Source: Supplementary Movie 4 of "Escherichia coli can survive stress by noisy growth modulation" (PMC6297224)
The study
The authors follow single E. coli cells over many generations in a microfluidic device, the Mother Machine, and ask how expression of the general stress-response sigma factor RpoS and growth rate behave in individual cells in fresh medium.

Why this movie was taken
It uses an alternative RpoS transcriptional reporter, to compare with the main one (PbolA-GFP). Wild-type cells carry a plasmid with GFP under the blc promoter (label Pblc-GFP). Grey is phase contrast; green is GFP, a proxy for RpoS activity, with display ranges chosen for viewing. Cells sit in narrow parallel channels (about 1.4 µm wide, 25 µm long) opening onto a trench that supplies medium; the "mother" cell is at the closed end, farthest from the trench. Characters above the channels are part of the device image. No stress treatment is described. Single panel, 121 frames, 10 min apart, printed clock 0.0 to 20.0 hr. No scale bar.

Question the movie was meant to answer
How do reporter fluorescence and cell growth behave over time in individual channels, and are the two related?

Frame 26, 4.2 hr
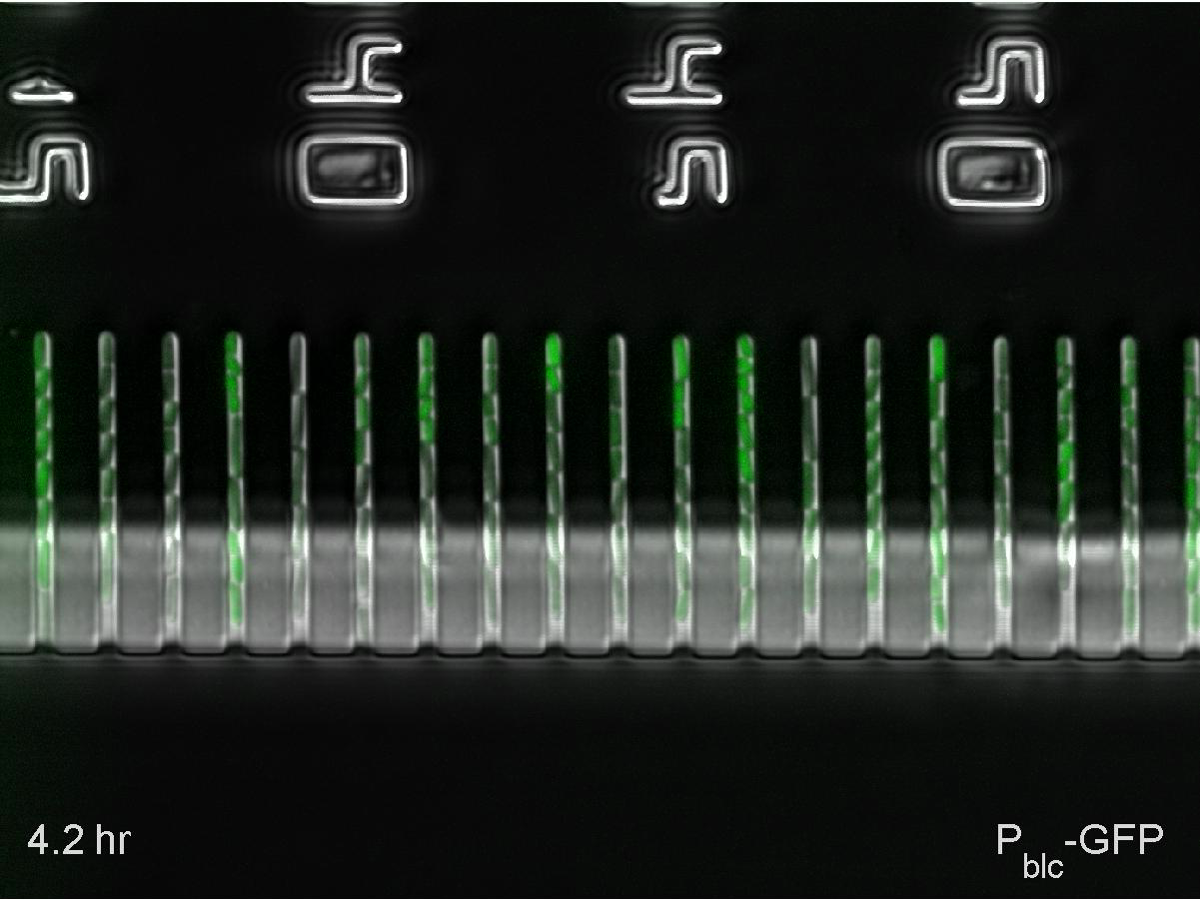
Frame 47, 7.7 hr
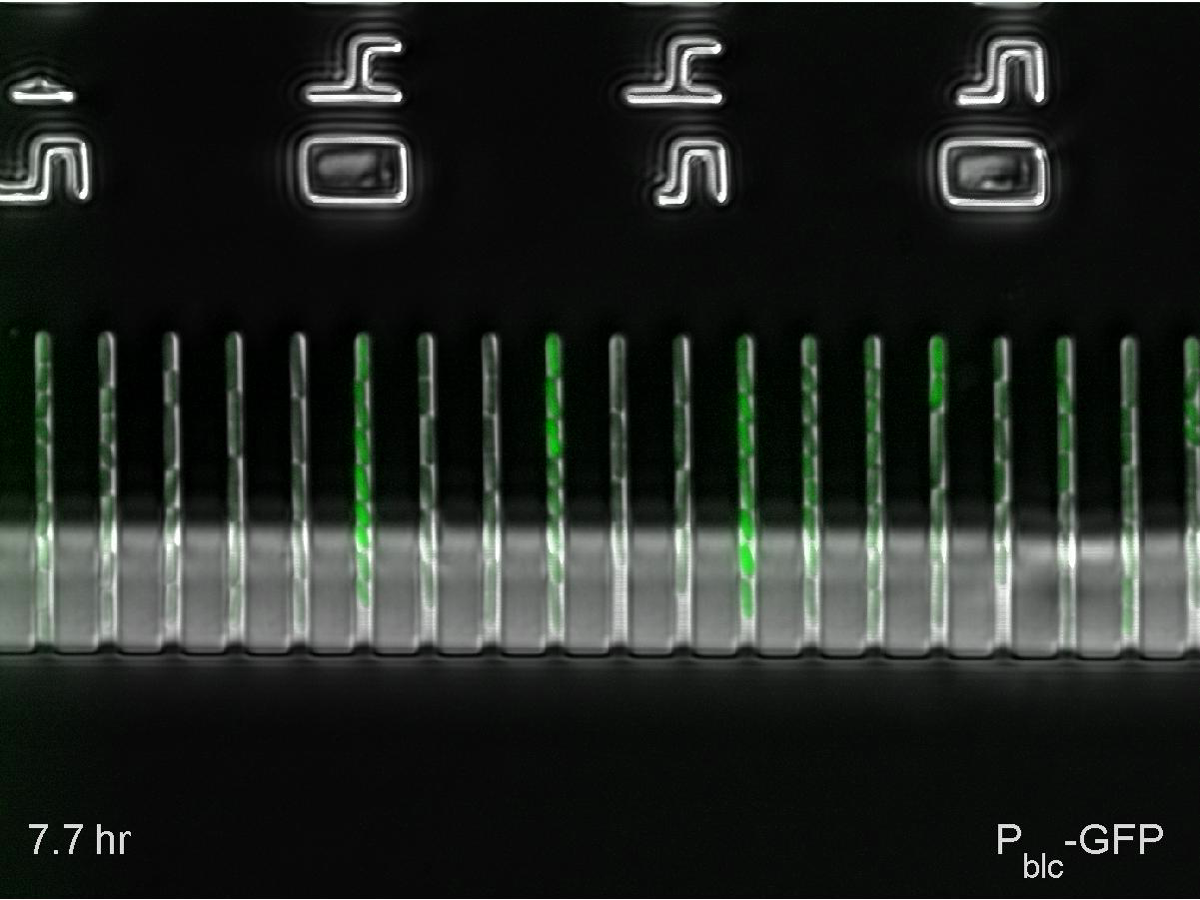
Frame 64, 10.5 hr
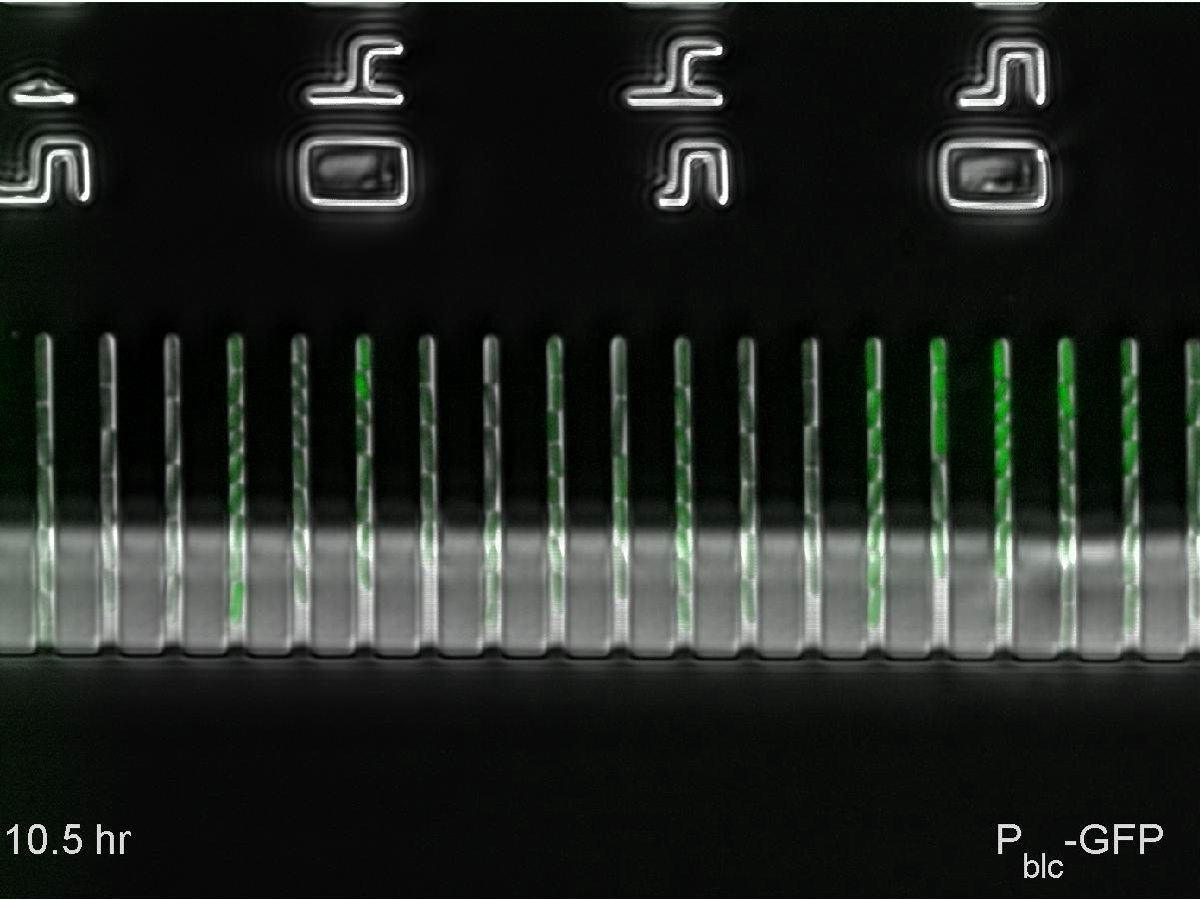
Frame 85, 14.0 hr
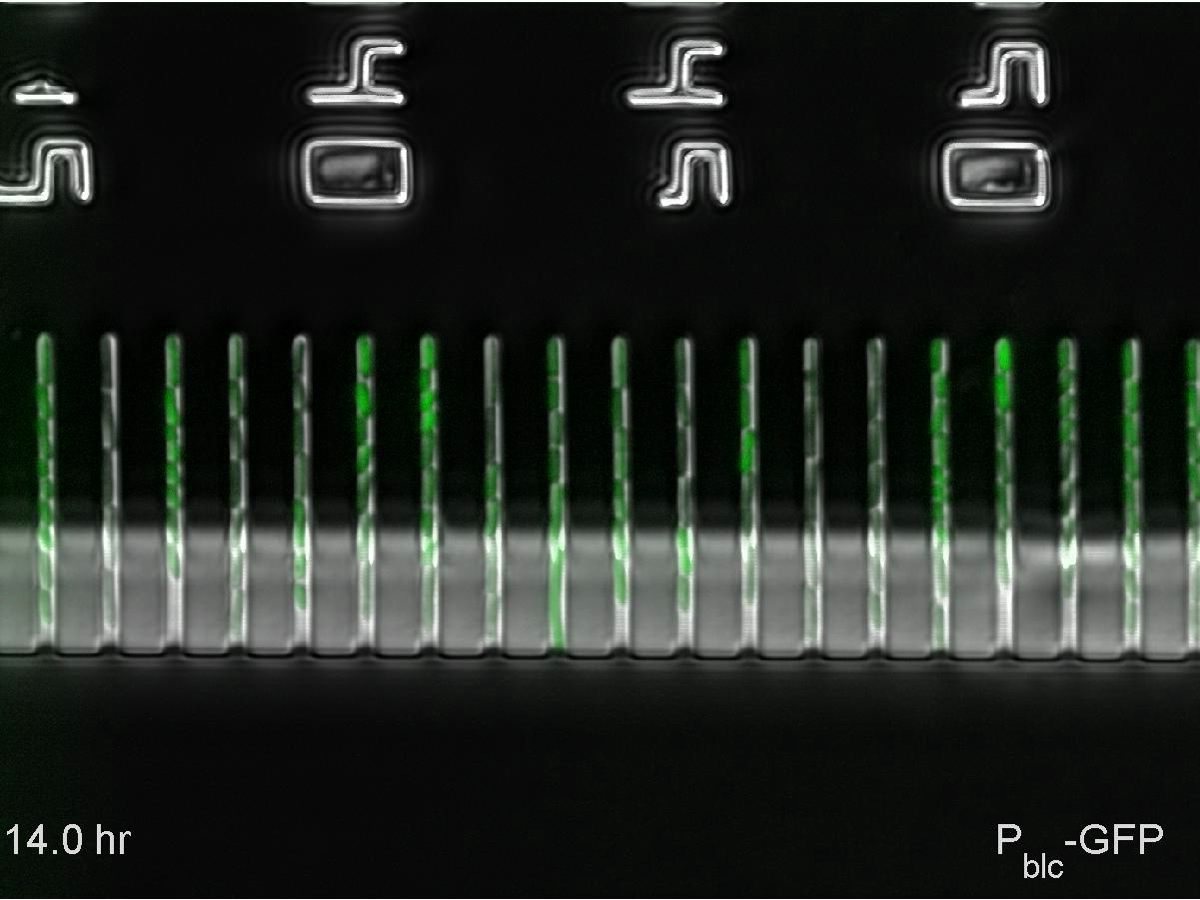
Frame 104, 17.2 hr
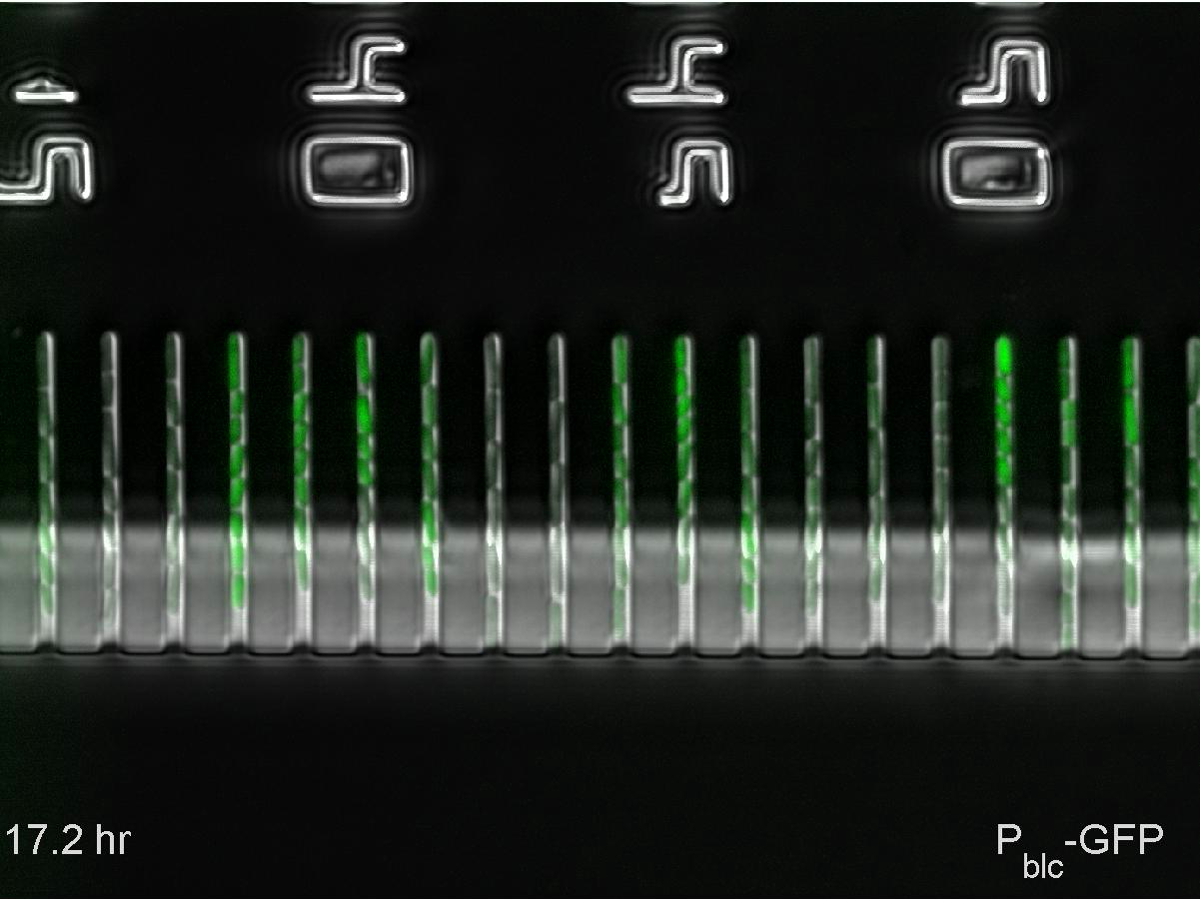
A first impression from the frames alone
Leaving a long RpoS-high state may involve delayed division, then a run of divisions. Seen: around 9.7-11.3 hr the bright stretch elongates as a few long cells with few visible borders. By about 12.5-14 hr the same stretch is many short cells, while growth has risen only from about 5% to 9% per 10 min. Inference: elongation may restart before division, with the postponed divisions completed together on recovery. Smooth exit at constant size control would not predict long cells first. Known: many bacteria leaving dormancy elongate before their first division.

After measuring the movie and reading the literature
One recovering lineage divides small; others do not
In one of 12 recoveries from a slow, stress-response-bright state, a bacterial family went from a few longer cells to many unusually short ones as growth picked up, but most other recoveries gave larger cells, so 'elongate first, then catch up on divisions' is not a general rule here.

What cannot be tested comes first: the movie carries no division-ring, nucleoid or membrane marker, so whether divisions were truly postponed is unknown.

What is seen. In the channel before '50', two slow, GFP-bright sisters of 56 and 46 px (4.4 and 3.6 um) at frame 59 are replaced by many short cells at frames 82-88. Mean cell length in the dark part of the channel falls from 48.6 to 27.5 px, and 30% of cells are then <=20 px, against 7.4% across the movie. The top cell grows 26 to 64 px over 35 frames, then divides at 46, 50 and 49 px after 8, 11 and 6 frames, while growth rises from 3.6 to 9.3% per 10 min. So divisions outpaced growth in this family.

What narrows the claim. The stretch is not made of the same cells throughout: the longest cell, the lower sister, reaches 85-95 px and moves out, while the short cells come mainly from the upper branch. The long cells are long only for slow cells; fast mothers divide at a median of 65 px. The reader's picture of all cells elongating and then dividing together does not fit, since the sisters behaved differently.

Does it repeat? The same tracker was run on the PbolA and PpoxB Mother Machine movies. Of 12 exits from slow cycles, the next division was larger in 8 and smaller in 4 (p=0.23). Of the 7 exits with a clear rise in growth, the focal one alone had a smaller next division. Channel-wide cell length fell in 4 of 12. Late speeding-up before division was seen in 12 of 24 long slow cycles. The usual course is a gradual climb in division length with growth (Spearman 0.52, 1,177 cycles).

Results against my own reading. The focal clone is an outlier rather than plainly ordinary; its late growth did exceed its mid-cycle growth; and the 15 slowest cycles add 28 px against 21 px (p=0.015), which mildly favours division lagging growth in deep pulses, although their division length does not differ (p=0.58).

The paper plots length and divisions through pulses (Supplementary Fig. 4a; also Fig. 2b and Supplementary Figs 1e, 6a) and models division as an adder, but I found no analysis of exit size. The nearest published result is first division after starvation (PMC6217170), with division delay on upshift (PMC10163005) close behind. What is left is a single unusual lineage: worth a note, not a rule.

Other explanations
(1) True postponed-then-completed divisions in this lineage (about 30% for this lineage, about 10% as a general feature). For: 64 px division after 5.8 h, then 46/50/49 px at 8, 11, 6 frames, and non-mother cells of 17-20 px. Against: the sister kept growing to ~85-95 px, so divisions were not shared in time; only 1 of 7 clear exits shows it. Missing tests: FtsZ, nucleoid and replication markers are not in the movie.
(2) Hidden septa in the 'long' cells (about 5%). Against: the sister septum shows from about f36 and new ones at f63, f68 and f71 in equally bright cells; no line inside the top cell at f45-62. A membrane dye is needed to exclude it.
(3) Over-detection of borders in the short phase (about 5%). The ~30% is an automatic count, but the small cells are also visible by eye in checks.
(4) Strict adder throughout (low). Against: the slowest cycles (<3.5%/frame, n=15) add 28 px against 21 px at 3.5-11% (p=0.015); added length falls with birth length in slow cycles (rho -0.28). Division length itself does not differ there (54 vs 50 px, p=0.58).

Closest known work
Nearest: PMC6217170 (opened, passages): starved E. coli fed glucose pulses elongate before the first division, mean size falls after the lag, and timing is set by FtsZ synthesis and degradation. Same: long then smaller on recovery. Differs: imposed starvation. Left as new: one spontaneous RpoS-pulse exit with the same look and unequal sisters, n=1. 
PMC10163005 (opened, passages): delayed division and overshoot in added volume on nutrient upshift; differs in an imposed shift. 
PMC11137094 (opened, passages): slow E. coli are smaller and sizer-like; steady growth, no pulses. 
PMC11773413 (opened, passages): single-cell recovery after low nutrients; lag and progeny number, not division size. 
PMC6297224 (opened): same pulses, length plotted, exit size not analysed. 
PMC3723540 (search abstract only): fast cells are over twice as large as slow ones.

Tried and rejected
First tracker locked on the channel-top halo and was rebuilt; stuck or empty channels (816; 707 and 1031 in the PpoxB movie) dropped and cycles born <15 px excluded. Outer bright half of the channel could not be read in phase, so GFP was used. The claim that elongation restarts late in slow cycles: late exceeded mid growth in 12 of 24 long slow cycles, and by my reading in 3 of the 7 clear exits including the focal one. My first draft called the focal lineage simply ordinary; the channel-wide count went against that and the claim was narrowed. Five of the 12 exits are weak (growth rise under 1.5x). Next-versus-last division size over the 12 is not significant (p=0.23). Movies 2 and 3 not opened.

